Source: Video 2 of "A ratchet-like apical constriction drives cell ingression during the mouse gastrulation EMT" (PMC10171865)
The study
The authors film live mouse embryos cultured outside the uterus, and analyse fixed ones, to study how cells of the epiblast (an epithelial layer) leave it at the primitive streak, on the posterior side of the embryo, to form mesoderm. They follow the apical cell surfaces and junctions, and the proteins located there.

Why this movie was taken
It is part of the basic description of cell behaviour in and around the streak. An E7.5 embryo carrying a ZO-1-GFP knock-in reporter, with no treatment described, is imaged from its posterior side. ZO-1-GFP marks tight junctions and so outlines the apical surfaces of epiblast cells; here the signal appears dark on a light background. Coloured dots mark individual cells followed by manual tracking; the colours appear only to tell cells apart. Single panel, confocal z-stacks (1 µm steps) shown as maximum projections, one time point every 5 min, clock printed from 0 to 240 min. Each time point is repeated over several video frames. No scale bar is visible in the frames supplied.

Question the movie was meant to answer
How do individual epiblast cells move within the plane of the layer near the primitive streak, and where and when do they leave it?

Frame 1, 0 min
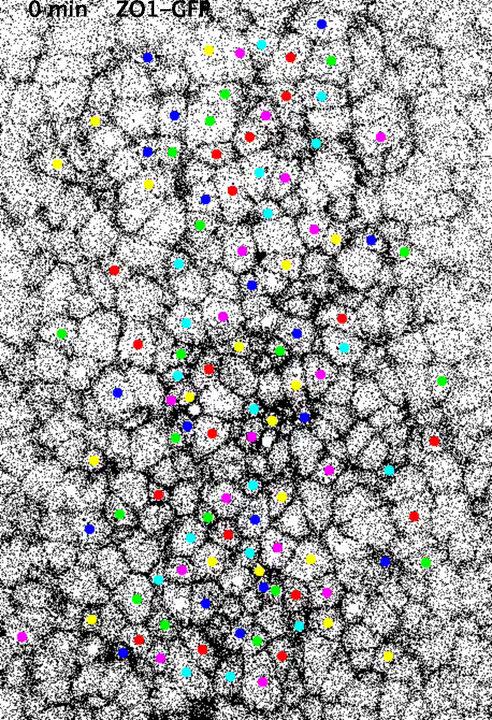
The posterior epiblast is a pseudostratified epithelium whose apical surfaces face the amniotic cavity, sealed to one another by tight junctions that contain ZO-1. At the primitive streak, cells undergo an epithelial-to-mesenchymal transition. From other work, the basement membrane breaks down there, and a leaving cell constricts its apical surface and delaminates basally [PMC7616279] to become mesoderm or endoderm. The layer must stay sealed meanwhile, so neighbours have to close over each vacated site, while proliferation and movement from the sides can replenish the streak.

Tracking individual apical surfaces tests whether cells flow toward the midline, exchange neighbours or divide there, and whether they exit singly and asynchronously or in groups.

At the start the sheet is continuous, with ZO-1 outlining a closed mosaic of polygons. Small, crowded apices with dense junctional signal form patches within a broad central region, probably the streak, rather than one narrow line. Between these patches lie large rounded apices, so the typical apex there is not clearly smaller than on the flanks, where outlines are fainter partly because the tissue curves away. The small apices may be constricting before exit and some large ones may be rounding for mitosis, but one time point cannot show either.

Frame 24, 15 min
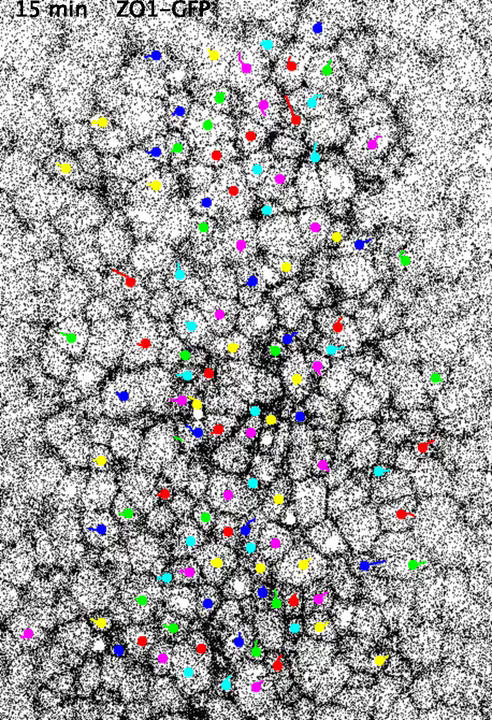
Cells flanking the streak are converging on it while the streak itself stays almost in place. Lateral cells on both sides have moved toward the midline, some by about half a cell width or more in 15 min, whereas most central cells barely shift. Because the two flanks move in opposite directions, simple drift of the embryo cannot account for this. Lateral cells are therefore probably feeding the streak, though tracks alone cannot say whether they migrate actively, are drawn in as apices vanish, or are pushed by proliferation behind them.

No tracked cell clearly leaves in these first 15 min. One cell with a small apex, at the side of the central band, has no position marked at 15 min, but its track is still drawn, so this is more likely a tracking gap than an exit. Several small streak apices do seem to be narrowing, because ZO-1 draws in closer to their centres between 0 and 15 min. That fits early apical constriction, although crowding by neighbours would look similar. ZO-1 shows no gap, so the sheet remains sealed.

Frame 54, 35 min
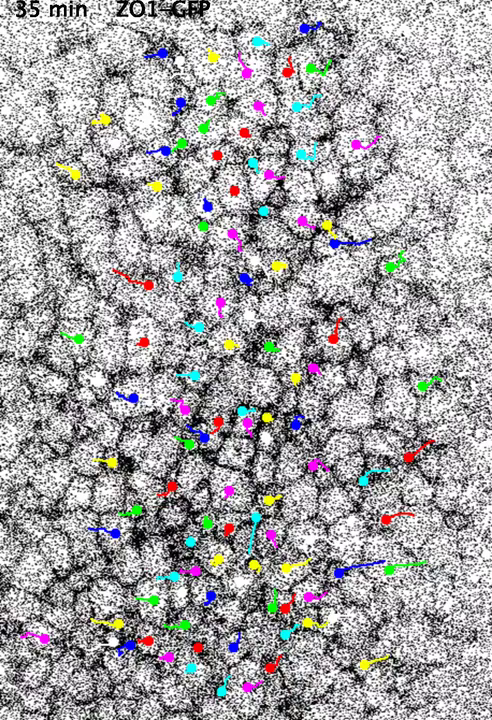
Ingression now becomes frequent while convergence continues: about ten tracked cells stop being followed between 20 and 35 min, nearly all in or bordering the central band, mostly among small, crowded apices. Around about seven of them, dense ZO-1 has drawn in close to the cell centre by the last tracked point, which most cells that remain do not show. These tracks therefore probably end because the apex closes; the basal exit itself is out of view. The losses are scattered along the streak and occur at different times, some beside neighbours that stay, which favours asynchronous, mostly individual exit.

Flanking cells keep moving inward, the fastest by about three-quarters of a cell width in 20 min, with few losses, so being near the midline probably matters for exit.

One streak cell moves about a cell length along the streak axis as its tracked neighbour disappears at 25 min, ending in or near the vacated space. Remaining cells thus seem to rearrange as others leave, and ZO-1 shows no lasting hole.

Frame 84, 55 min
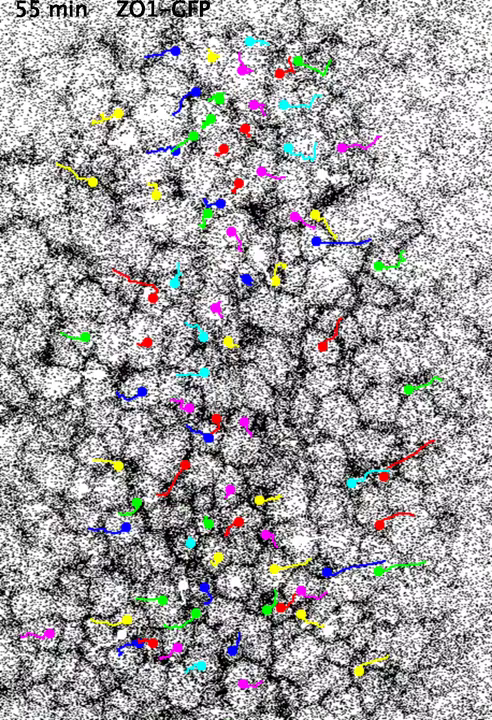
Ingression continues across the streak and is now locally concentrated. About twenty tracked cells stop being followed in 20 min, roughly double the earlier count. Most were in the central band or its borders. In mid-streak, about eight near-neighbours disappear over the whole interval, one or two per 5 min, while others among them remain. This refines the scattered picture: exits can cluster in space yet stay staggered in time, so each cell probably closes its apex on its own schedule within a permissive zone.

Apical closure is visible in most of these losses. Dense ZO-1 lies close around about eighteen of the cells at their last tracked point, and several of those had broad, clear apices half an hour or more earlier. A junctional ring shrinking inward explains that change better than crowding alone. The vacated sites show no lasting hole, so neighbours presumably sealed them.

Both flanks still converge, mostly by a quarter to a third of a cell width and at most by about two-thirds, unevenly between neighbours. Untracked cells now occupy the mid-streak region, fitting replacement, but their origin cannot be traced.

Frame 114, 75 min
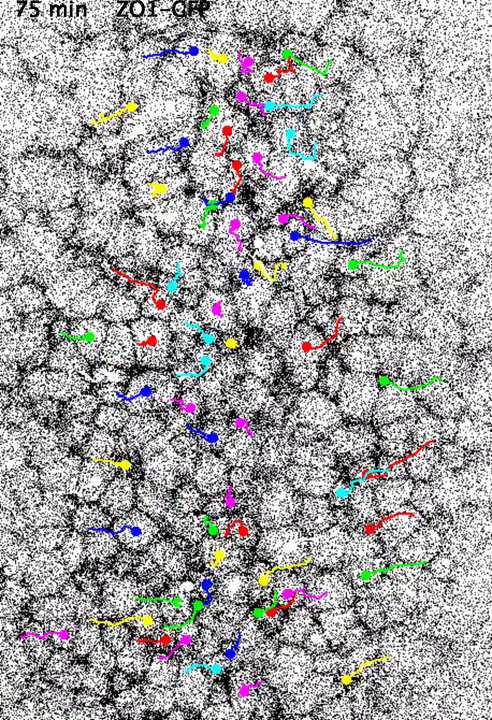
Cells keep leaving the streak while the flanks resupply it, and the site of most loss has changed. About sixteen tracked cells drop out over 20 min, slightly fewer than before. The mid-streak cluster is quieter, with many remaining tracked cells almost stationary, although its depletion leaves fewer cells to lose. Four near-neighbours in the upper streak and several farther down vanish at different times, still favouring staggered, individual exits.

One cell that had moved diagonally into the band is lost by 65 min, linking inward travel to probable ingression. Exit is not confined to the midline: at least two cells lost well out on the flanks had clear apices half an hour earlier and end with dense ZO-1 drawn in around them, as most of the streak losses do. Apices therefore probably also close on the flanks, less often.

In mid-streak, ZO-1 condenses into a dense focus beside a tracked cell that stays, consistent with an untracked apex constricting, though junction crowding could look similar.

Both flanks advance, the fastest cells by just over half a cell width. Upper-streak cells shift one way along the axis and lower cells slightly the other way, so the streak may be lengthening as it narrows; no lasting hole appears.

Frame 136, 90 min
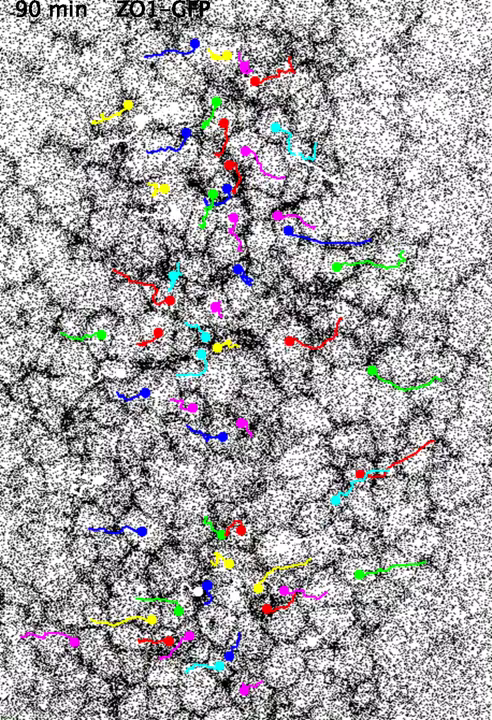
Incoming cells now appear to reach the streak and leave, so convergence and probable ingression are linked in the same cells. About eleven tracked cells drop out in 15 min, three, then six, then two per 5 min. Eight lie in the central band or its borders, and at least four of these, in the upper and lower streak, had first moved inward. The three losses out on the flanks also end with dense ZO-1 close around the cell, so they too are probably small closing apices rather than tracking failures.

Time near the midline does not by itself set the moment of exit: several mid-streak cells that barely moved earlier remain, while these newer arrivals go. Each cell probably needs its own trigger for apical closure. Most of the lost cells end with ZO-1 drawn in to the cell centre. ZO-1 stays dense beside one vacated site afterwards, so a remnant of the collapsed ring, or the neighbours' junctions brought together there, seems to outlast the exit.

Both flanks advance by up to about half a cell width, and ZO-1 shows no lasting hole, so incoming cells probably help keep the sheet closed.

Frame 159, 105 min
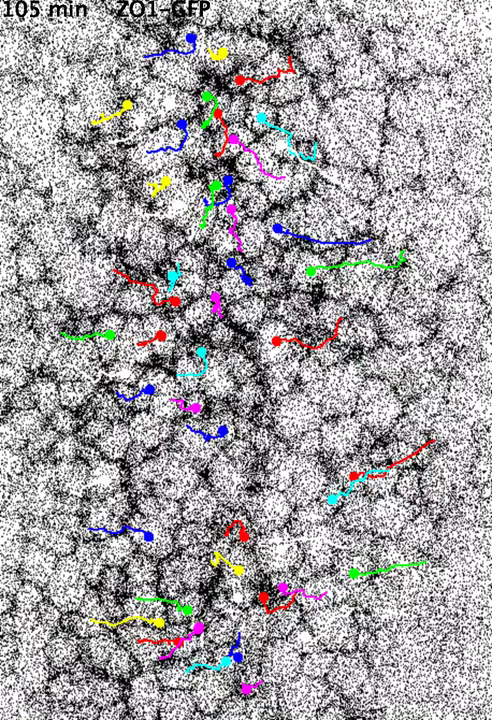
Both long-term residents of the streak and recent arrivals now appear to leave. About eleven tracked cells drop out (two, then five, then four per 5 min), nine of them in the central band or its borders. Most end with dense ZO-1 drawn in around the cell, so apical closure is the likely cause; of the two on the outer flanks, one shows this clearly and the other only weakly. Some losses are mid- and lower-streak cells that had barely moved, whereas at least two others had first travelled well inward. Residents therefore seem delayed rather than exempt, which fits individually timed exit.

Two mid-streak neighbours vanish 5 min apart while a third stays. The tracked cells above and below do not close together there, so untracked apices probably fill the space. Higher up, ZO-1 stays dense where another cell was lost, consistent with a collapsed junctional ring or crowded neighbours.

Convergence is now uneven: one flank advances by up to about half a cell width, the other mostly less, and a few of its upper cells retreat slightly. Many upper cells also shift together along the streak, so tissue stretching or embryo drift may contribute.

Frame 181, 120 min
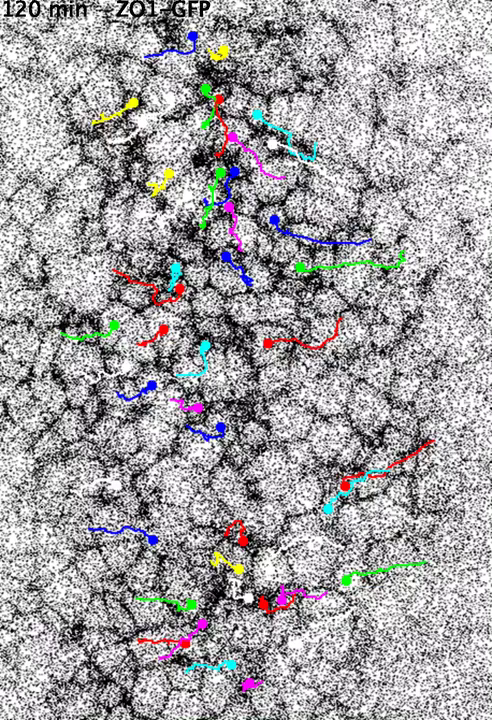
Ingression appears to slow, though it still takes both residents and arrivals. About five tracked cells drop out in 15 min (one, then two, then two per 5 min), compared with about eleven in the previous 15 min, a fall larger than the shrinking tracked pool alone would produce, although the numbers are small. A mid-streak cell and a lower one had barely moved. Three others, two upper and one lower, had travelled inward first. The lower arrival was still short of the midline, but ZO-1 had drawn in around it, so its apex probably closed there; the lower cell that had barely moved shows no such change, so its loss is less certain. One upper-streak cell goes unmarked at 110 and 115 min and then reappears, showing again that a brief gap is not an exit.

Convergence is also slower, mostly a third of a cell width or less. Upper cells shift along the streak while several lower flank cells move the opposite way, so the tissue may be stretching rather than simply drifting.

In the upper streak, dense ZO-1 is now gathered into a narrow column at the midline, where an hour earlier it was spread widely. That fits junctions carried in from both flanks and small apices crowding there, rather than one collapsing ring.

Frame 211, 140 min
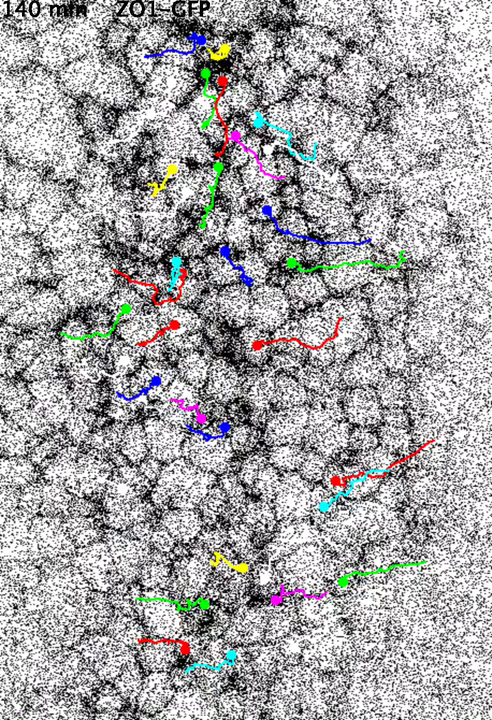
Ingression picks up again, so the slowdown noted at 120 min was not sustained. About ten tracked cells drop out in 20 min (two, two, four, then two per 5 min), from a shrinking pool. Eight lie in or beside the streak, about five of them in its lower part. Nearly all, including the two farther out, end with dense ZO-1 drawn in around the cell, so apical closure probably ends these tracks wherever they lie. Two upper-to-mid-streak neighbours vanish in the same 5 min step while a third stays, so adjacent exits can nearly coincide, though nothing shows they are coordinated.

One mid-streak cell edges toward a patch of dense ZO-1 and is lost by 140 min, consistent with its junctional ring collapsing, although the patch was already dense beforehand.

Near the top, two streak cells move almost half a cell width along the axis toward tracked cells above that barely shift, while those just below lag. Dense ZO-1 lies between, suggesting that an untracked apex there is shrinking and drawing neighbours in. Both flanks still converge, mostly by a third of a cell width or less, and no lasting hole appears.

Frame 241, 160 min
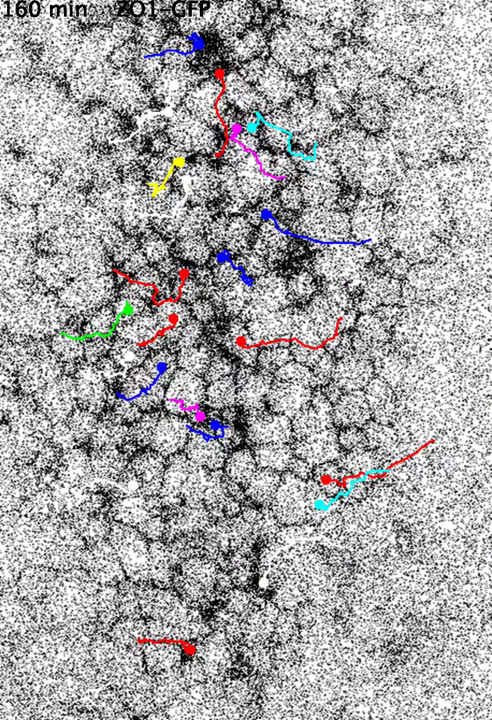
Ingression continues at about the same pace, again taking residents and arrivals alike. About ten tracked cells drop out in 20 min (two, two, two, then four per 5 min), mostly in or beside the streak, and about nine end with dense ZO-1 drawn in around the cell. Lower-streak losses leave few tracked cells there. One, well out on the flank, is doubtful because ZO-1 is becoming faint there.

At the top of the streak, two neighbours vanish in the same 5 min step beside dense ZO-1. By 160 min this mass is more compact, though no less dense, while a cell just below keeps moving toward it. This refines my single-untracked-apex idea: several apices, including these two, are probably shrinking there together. In mid-streak, one neighbour goes and the adjacent one stays.

An inward-travelling flank cell is lost by 160 min, still short of the midline. Its apex was clear half an hour or more earlier, and ZO-1 then thickens and closes in on its centre, so it has probably constricted where it stood. The exit zone therefore seems to extend beyond the midline itself.

Convergence is slow, under half a cell width at most, and no lasting hole appears.

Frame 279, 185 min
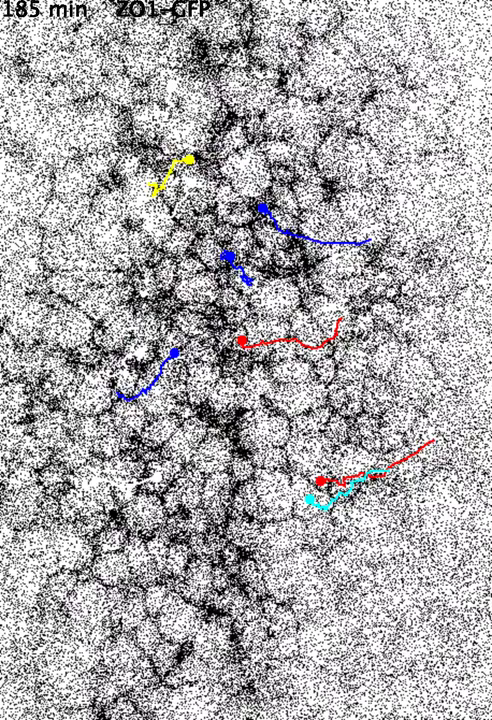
Ingression continues, and the dense upper-streak site now appears to resolve. The two cells beside it, one of which had travelled along the streak toward it, drop out together by 165 min. The broad ZO-1 mass then shrinks to a smaller focus, about two-thirds as wide by 185 min. This fits several apices closing together, with their junctional ZO-1 then removed or carried inward, though noisier signal may exaggerate the fading.

About eleven tracked cells drop out in 25 min from about twenty-two tracks, so half the remaining pool goes and loss is still brisk. Most end with ZO-1 drawn in around the cell. Two adjacent upper-streak cells go 5 min apart, and two lower neighbours beside dense ZO-1 go 15 min apart, again favouring individual timing. One flank arrival is lost still short of the midline, as at 160 min.

A mid-streak resident and an earlier arrival nearby barely move yet remain. Convergence is slow, about half a cell width at most, and no lasting hole appears, so untracked neighbours presumably keep sealing the sheet.

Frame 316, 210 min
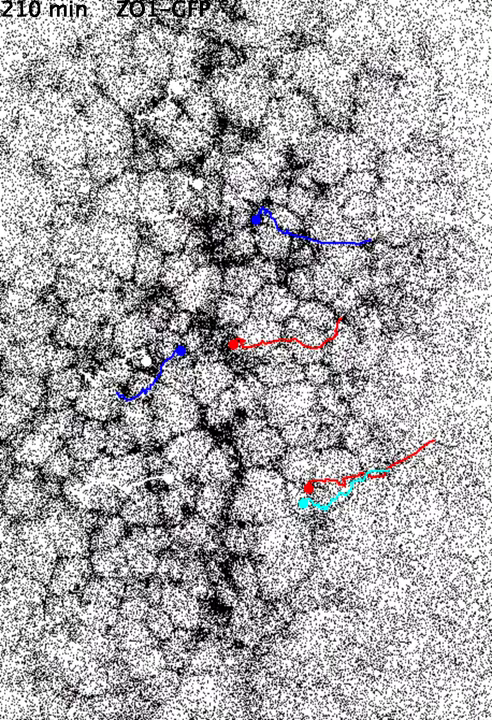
Ingression among the tracked cells slows sharply, while the flanks keep edging inward. Only two tracks end, both by 190 min: the mid-streak resident that had outlasted its neighbours and an upper cell that had moved diagonally toward the midline. None of the nine others ends over the next 20 min. The small pool makes this lull hard to separate from chance.

ZO-1 was already dense around the resident at 165–180 min, before its track ended, which fits its own apex closing. The signal there then weakens and thickens again by about 205–210 min, well after the loss. That second rise points to neighbours crowding in or constricting in turn, although the image is also sharper then.

Two mid-streak arrivals from opposite flanks close the gap between them by about a third of a cell width, and the lower pair creeps inward side by side. All four remain, so reaching the streak area still does not mean prompt exit. An upper arrival reverses slightly along the streak late on, perhaps drawn by local apical closure or tissue movement. No lasting hole appears, so the sheet stays sealed.

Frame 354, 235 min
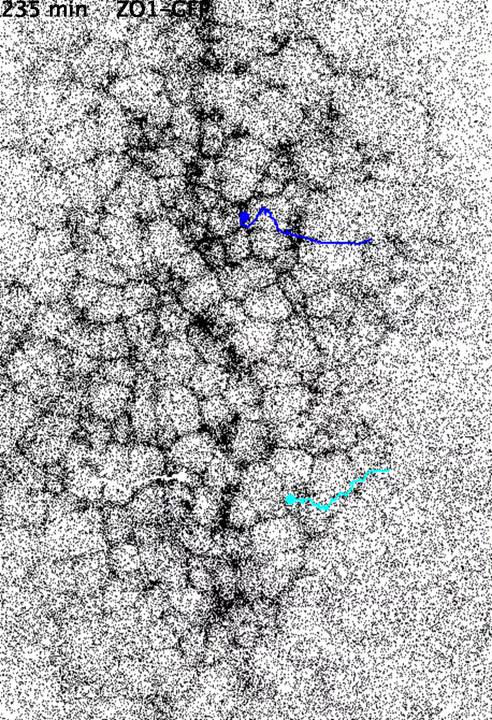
Ingression among the tracked cells resumes: six of the nine remaining tracks end in 25 min (none, two, two, one, then one per 5 min). Because these losses come from the same small pool, depletion alone no longer explains the lull noted at 210 min, though the numbers are small.

The two mid-streak arrivals from opposite flanks, still about one and a half cell widths apart, vanish together by 220 min beside dense ZO-1, which has clearly closed in on one of them. Cells from both sides thus appear to leave close to the same place, although a shared time step does not show coordination. In the lower pair, one cell is lost by 225 min while its companion continues inward, again favouring individual timing. That cell and another lost by 235 min are still about two cell widths or more from the midline, yet ZO-1 is dense close around both at the end, so they probably closed their apices before reaching it.

Near the upper arrival, dense ZO-1 becomes readable as several small polygons, supporting crowded small apices, though sharper signal could contribute. The three survivors edge inward by about a quarter of a cell width, and no lasting hole appears.

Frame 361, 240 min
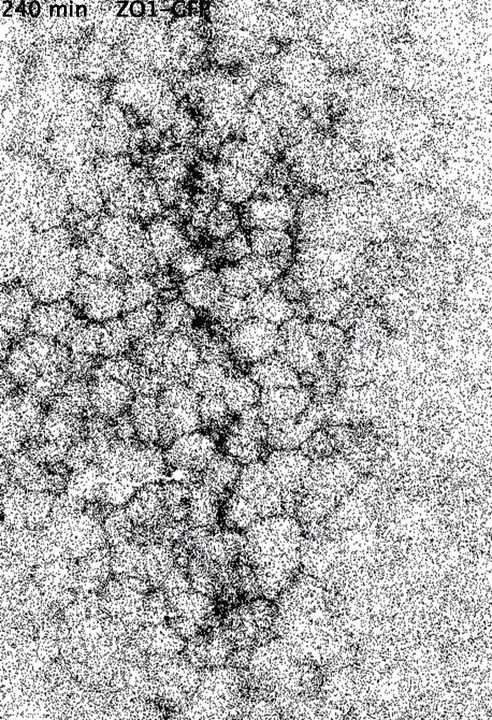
Ingression probably continues to the end of the recording, because two of the last three tracked cells, both arrivals from the same flank, are lost in this 5 min step. The upper arrival had reached the streak's crowded small apices, and a short, dense ZO-1 segment now lies where it was. That fits a junctional ring collapsing as the apex closes, although the tracking dot could have hidden the same signal before. The lower arrival was nearly two cell widths short of the midline, but ZO-1 had drawn in around it by its last tracked point, so it may have closed its apex on the flank. Because this is the final time point, neither can be distinguished from a brief tracking gap. The lone survivor, from the opposite flank, barely moves.

No lasting hole appears, so the epithelium still seems sealed. Across the four hours, flank cells converge and are lost mainly in or near the streak, residents and arrivals alike, usually at staggered times even between neighbours. In most cases ZO-1 closes in on the cell before its track ends. This supports individually timed apical closure within a broad permissive zone centred on the streak, though basal exit was never seen.

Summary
The posterior epiblast works as a sealed sheet that loses cells at the primitive streak while cells from both flanks move in to replace them. At 0 min, ZO-1 outlines a closed mosaic, with patches of small, crowded apices in a broad central region. By 15 min the flanks converge while central cells barely shift. Tracked cells are then lost mainly in or beside the streak: about ten at 20–35 min and twenty at 35–55 min, then fewer as the tracked pool shrinks. Most losses are preceded by apical closure: on average ZO-1 draws in from an outline toward the cell centre over about the last 25–30 min of a track. From about 75–90 min, cells that had travelled inward are lost as well as residents. Dense ZO-1 gathers into a narrow midline column, by about 120 min in the upper streak and 180 min lower down. By 185 min, surviving flank cells have moved about one to just over three cell widths, and by 240 min one tracked cell remains. No lasting hole appears, so neighbours and newcomers presumably close each site.

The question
The movie answers most of this. Flank cells travel toward the midline throughout, while streak cells mostly stay near it, some shifting along it. Tracked cells are lost about twice as often within one and a half to two cell widths of the midline as farther out, roughly 20% against 10% or less per 15 min. Losses on the flanks show the same inward collapse of ZO-1 as those in the streak, so exit is concentrated there, not confined to it. Timing is individual: cells that start as neighbours end no closer in time than chance predicts, although some pairs vanish in one 5 min step (135, 155 and 220 min). In chick too, cells reaching the streak together need not ingress together, and few complete exit far from it [PMC4029171]. Limits remain. Projections hide basal exit, tracking gaps occur, and about one loss in five shows no clear closure and could be a division or a tracking failure. Cells were tracked by hand from the first time point and nearly all tracks end, so leavers may have been chosen, and these rates need not apply to the whole epiblast.

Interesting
1. *Axial spreading.* From 55–75 min and again at 105–120 min, upper cells shift along the streak one way and lower cells the other. Convergence may accompany tissue elongation. Moderately sure of the movement, less of its cause, since embryo growth or drift could contribute. Test: measure strain and neighbour exchange with a membrane marker and drift correction.

2. *Unequal flanks.* Long-lasting tracks from one flank cover two to just over three cell widths, those from the other mostly one to just over two. Supply to the streak may be asymmetric, or the view tilted, or the tracked cells may have started at different distances. Low confidence. Test: track in three dimensions across several embryos.

3. *Dense ZO-1 foci.* A broad upper-streak mass persists from about 140 to 165 min and shrinks by 175–185 min, and a narrow chain of dense patches lies along the midline at 240 min. These may be clusters of constricting apices whose closure pulls on neighbours. Moderate confidence that apices close there, low confidence in the pulling. Test: image mosaically labelled cells with myosin at higher time resolution, then cut junctions by laser to measure tension.

